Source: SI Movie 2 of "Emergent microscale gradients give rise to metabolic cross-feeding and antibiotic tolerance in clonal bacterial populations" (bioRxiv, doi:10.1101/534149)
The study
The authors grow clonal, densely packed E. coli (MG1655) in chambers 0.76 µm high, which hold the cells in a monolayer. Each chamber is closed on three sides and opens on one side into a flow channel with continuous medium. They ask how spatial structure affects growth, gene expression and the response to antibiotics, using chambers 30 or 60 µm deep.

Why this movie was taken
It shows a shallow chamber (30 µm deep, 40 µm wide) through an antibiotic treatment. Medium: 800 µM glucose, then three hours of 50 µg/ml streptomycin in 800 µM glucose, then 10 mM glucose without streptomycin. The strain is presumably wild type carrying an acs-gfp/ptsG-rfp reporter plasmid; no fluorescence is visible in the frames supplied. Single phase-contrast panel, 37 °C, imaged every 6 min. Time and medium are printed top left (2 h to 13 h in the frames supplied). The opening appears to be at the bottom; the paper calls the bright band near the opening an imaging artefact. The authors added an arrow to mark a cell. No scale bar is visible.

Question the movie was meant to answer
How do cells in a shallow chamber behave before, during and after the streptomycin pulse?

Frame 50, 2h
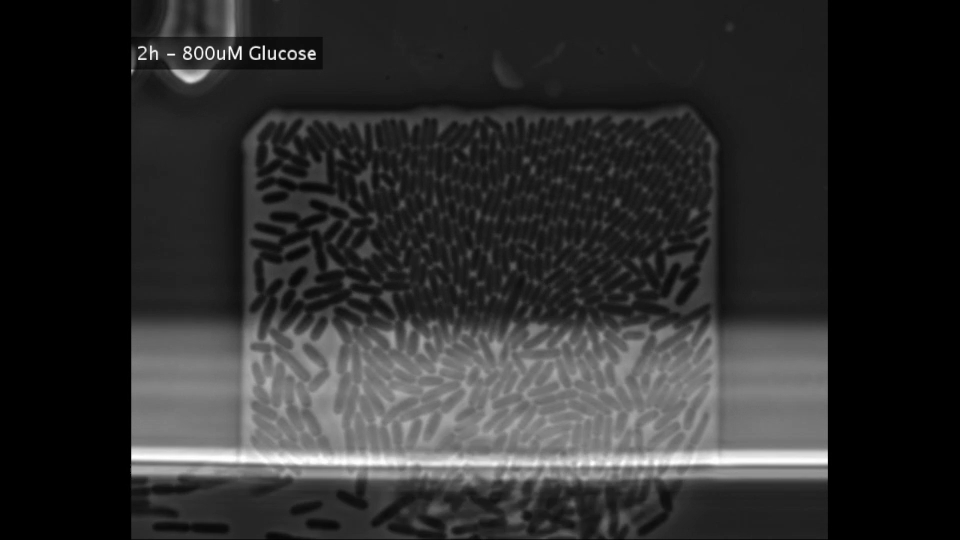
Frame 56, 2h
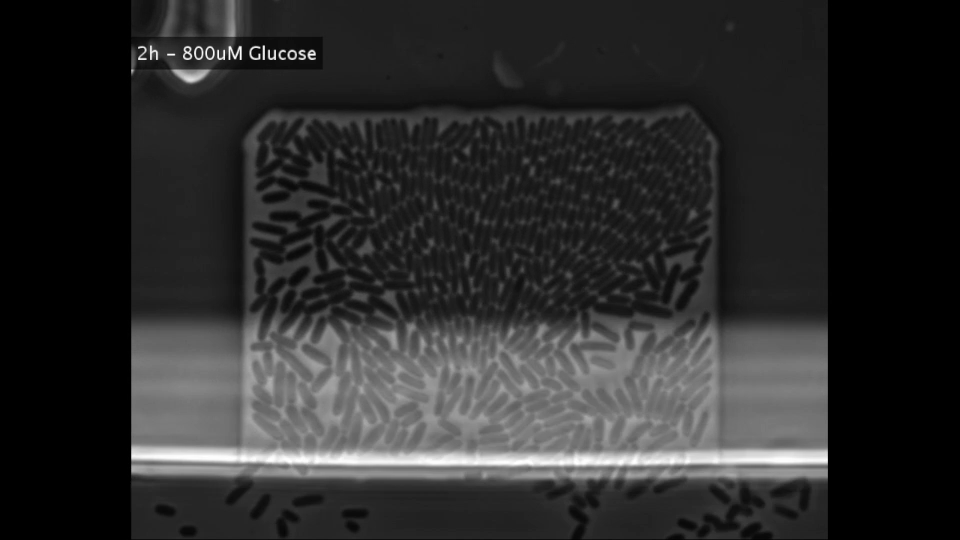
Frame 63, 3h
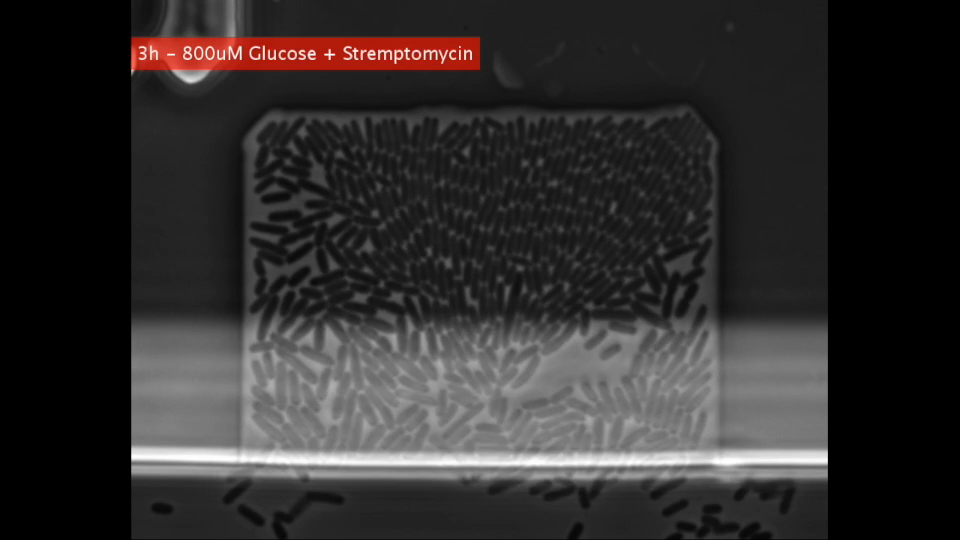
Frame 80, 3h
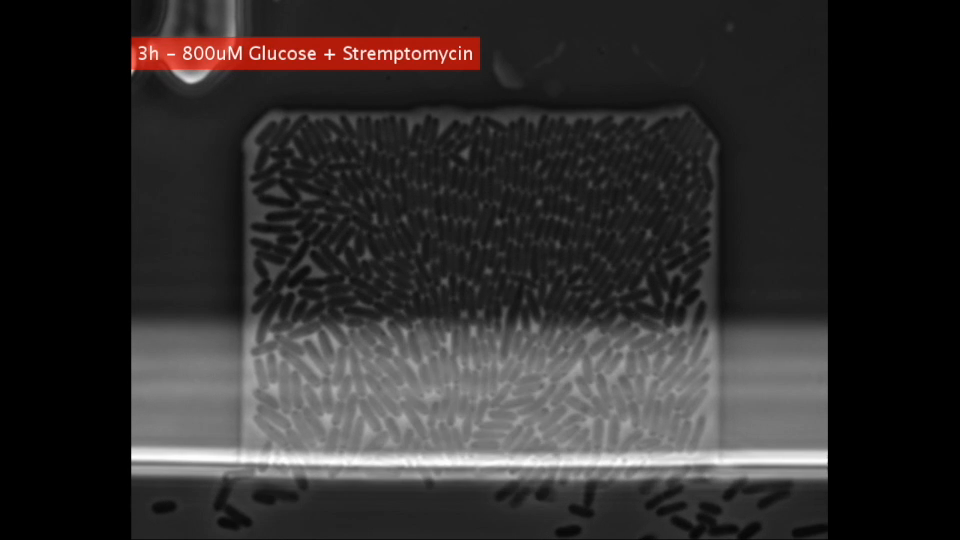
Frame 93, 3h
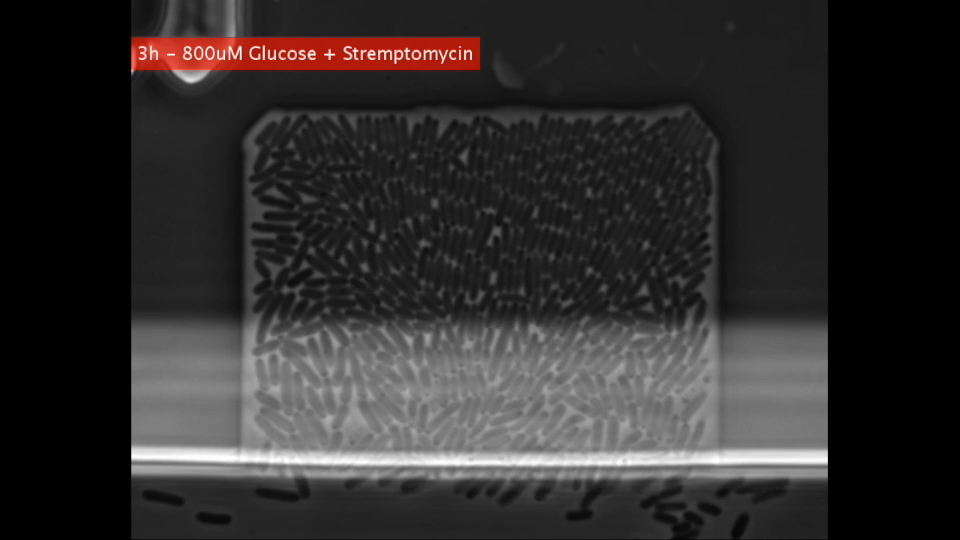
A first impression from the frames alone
Back cells speed up before the drug and grow fastest in its first hour. Frames: slim rods that were still at 2h begin to slide toward the opening and into the loose left pocket before the streptomycin label appears. They expand faster during roughly the first hour of the pulse. Inference: repeated loss of front cells, and later poisoning of the best-fed front cells, would cut glucose consumption and let more glucose reach the back. The drug could thus wake the cells that slow growth was protecting. Relaxation of crowding is a competing cause because front loss also removes resistance.

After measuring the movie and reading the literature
Back cells resume after a shared growth pause
Bacteria at the back of the chamber start expanding again before the antibiotic and expand fastest in its first hour, but the early rise is recovery from a brief growth stop that the paper's other movie also shows, and faster back growth during the drug is already reported and explained by the authors.

What could not be tested comes first. There is one shallow and one deep movie, no drug-free chamber, no reporter channel, and no usable growth rate near the opening or from single cells. The cause of either event below is therefore inferred.

In this shallow chamber the back cells do lie still at about 2 h, expand again before the streptomycin label, expand most in its first hour, and stop. Expansion 2-9 um from the closed end is about zero at frames 28-44, 0.16 per hour at 44-61, 0.23 in the first drug hour and 0.02 at 1.5-2.5 h. Ten of ten first-hour intervals exceed the pre-pause median, and none of five in the pause do. The method recovers known synthetic strain, and packing does not loosen during the rise.

The early part changes meaning in context. Before the still period the back was already expanding, median 0.17 per hour, partly by sudden slides. Image motion then falls at all five depth bands together and returns front first. SI Movie 1 shows the same stop, also about an hour before its label, with recovery moving inward from the opening. So, in two of two movies, the 'speed-up before the drug' is best read as recovery from a shared disturbance, perhaps of medium supply; flow was not measured. Front loss does not explain the onset: the mouth pile is swept away only at frames 54-58, after recovery began, and the large slide at 21-24 is followed by a pause.

The drug-phase rise is real in part of the back. It is clear at 9-13 um (0.14 to 0.32 per hour), but nearest the back it does not significantly exceed the pre-pause level (p=0.16). In SI Movie 1 it appears in one of four bands, 10-20 um from the back (0.07 to 0.13; 11 of 11 intervals), and not at 0-10 or 20-30 um. The paper already reports faster back growth during streptomycin, proposes nutrients freed by dying front cells, and plots it for deep chambers in Fig 4B. Stevanovic et al. 2022 saw interior E. coli grow transiently when tetracycline slowed the feeding edge.

What is left is the depth-resolved first hour in one shallow chamber, an extension of the authors' result, and the pause, which looks technical but would fall inside their two-hour 'before' window if these chambers were analysed. Drug-free chambers, reporter images and flow logs would separate freed glucose from recovery and pressure release.

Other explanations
1. Relaxation after front loss. For: the slide at 21->24 and the void at frame 61; packing falls in the pre period (-0.04 and -0.11 per h). Against: packing does not fall during resumption or the drug hour. As main cause of the 44-96 rise: 0.15.

2. Front loss letting in glucose before the drug (the first reader's mechanism). Against: the 21->24 slide is followed by a pause, not a speed-up; the mouth pile goes only at 54->58, after recovery began at 41-48; SI Movie 1 pauses in step. For the onset: 0.1. The flush may add to the later rise, untested.

3. Shorter image interval during the pause. The paper uses 1.75 min imaging, in an earlier hour. Against: expansion is about zero, not about 0.3 of normal, and recovery is staggered by depth. 0.08.

4. Mouth pile blocking supply. The pile is present before, during and after the pause. 0.1.

5. Shared temperature or oxygen change. Fits the synchrony, less well the front-to-back recovery; untested. 0.2.

6. Fade-in, drift, focus. The fade ends by about frame 31, drift is at most about 1.7 px, sharpness is flat. Rejected for the pause; the fade may affect pre-period packing values.

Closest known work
Source preprint 10.1101/534149 (opened): same experiment, same drug-phase effect and same freed-nutrient explanation, in deep chambers. Left over: the first drug hour by depth in a shallow chamber, and the pause.

PMC9093743, Stevanovic et al. 2022 (opened by keyword passages): nearest independent result. E. coli monolayer traps fed from one edge; when tetracycline slows the edge, cells at 115 um depth grow transiently, and the model cell's growth is 'triggered by increased nutrient availability'. Same: drug slows the feeding edge and wakes the interior. Differs: inducible tet resistance and recovery, 170 um traps, another drug.

PMC8857140 (opening seen in search only, a check, not opened): B. subtilis model in which low-growth periods let nutrients reach the interior.

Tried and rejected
Automatic single-cell elongation gave 1-15 usable cells per band and is not used. Flow in forward zones gives negative or erratic values, so no front growth rate is claimed; in SI Movie 1 the 30-40 um band reads only 0.07 per h before the drug, far below the untreated profile in Fig 2B, showing the method fails there. The Methods also exclude the halo zone. First label-timing attempts failed and were redone. Channel image change did not show a flow stop. Literature searches: checks.

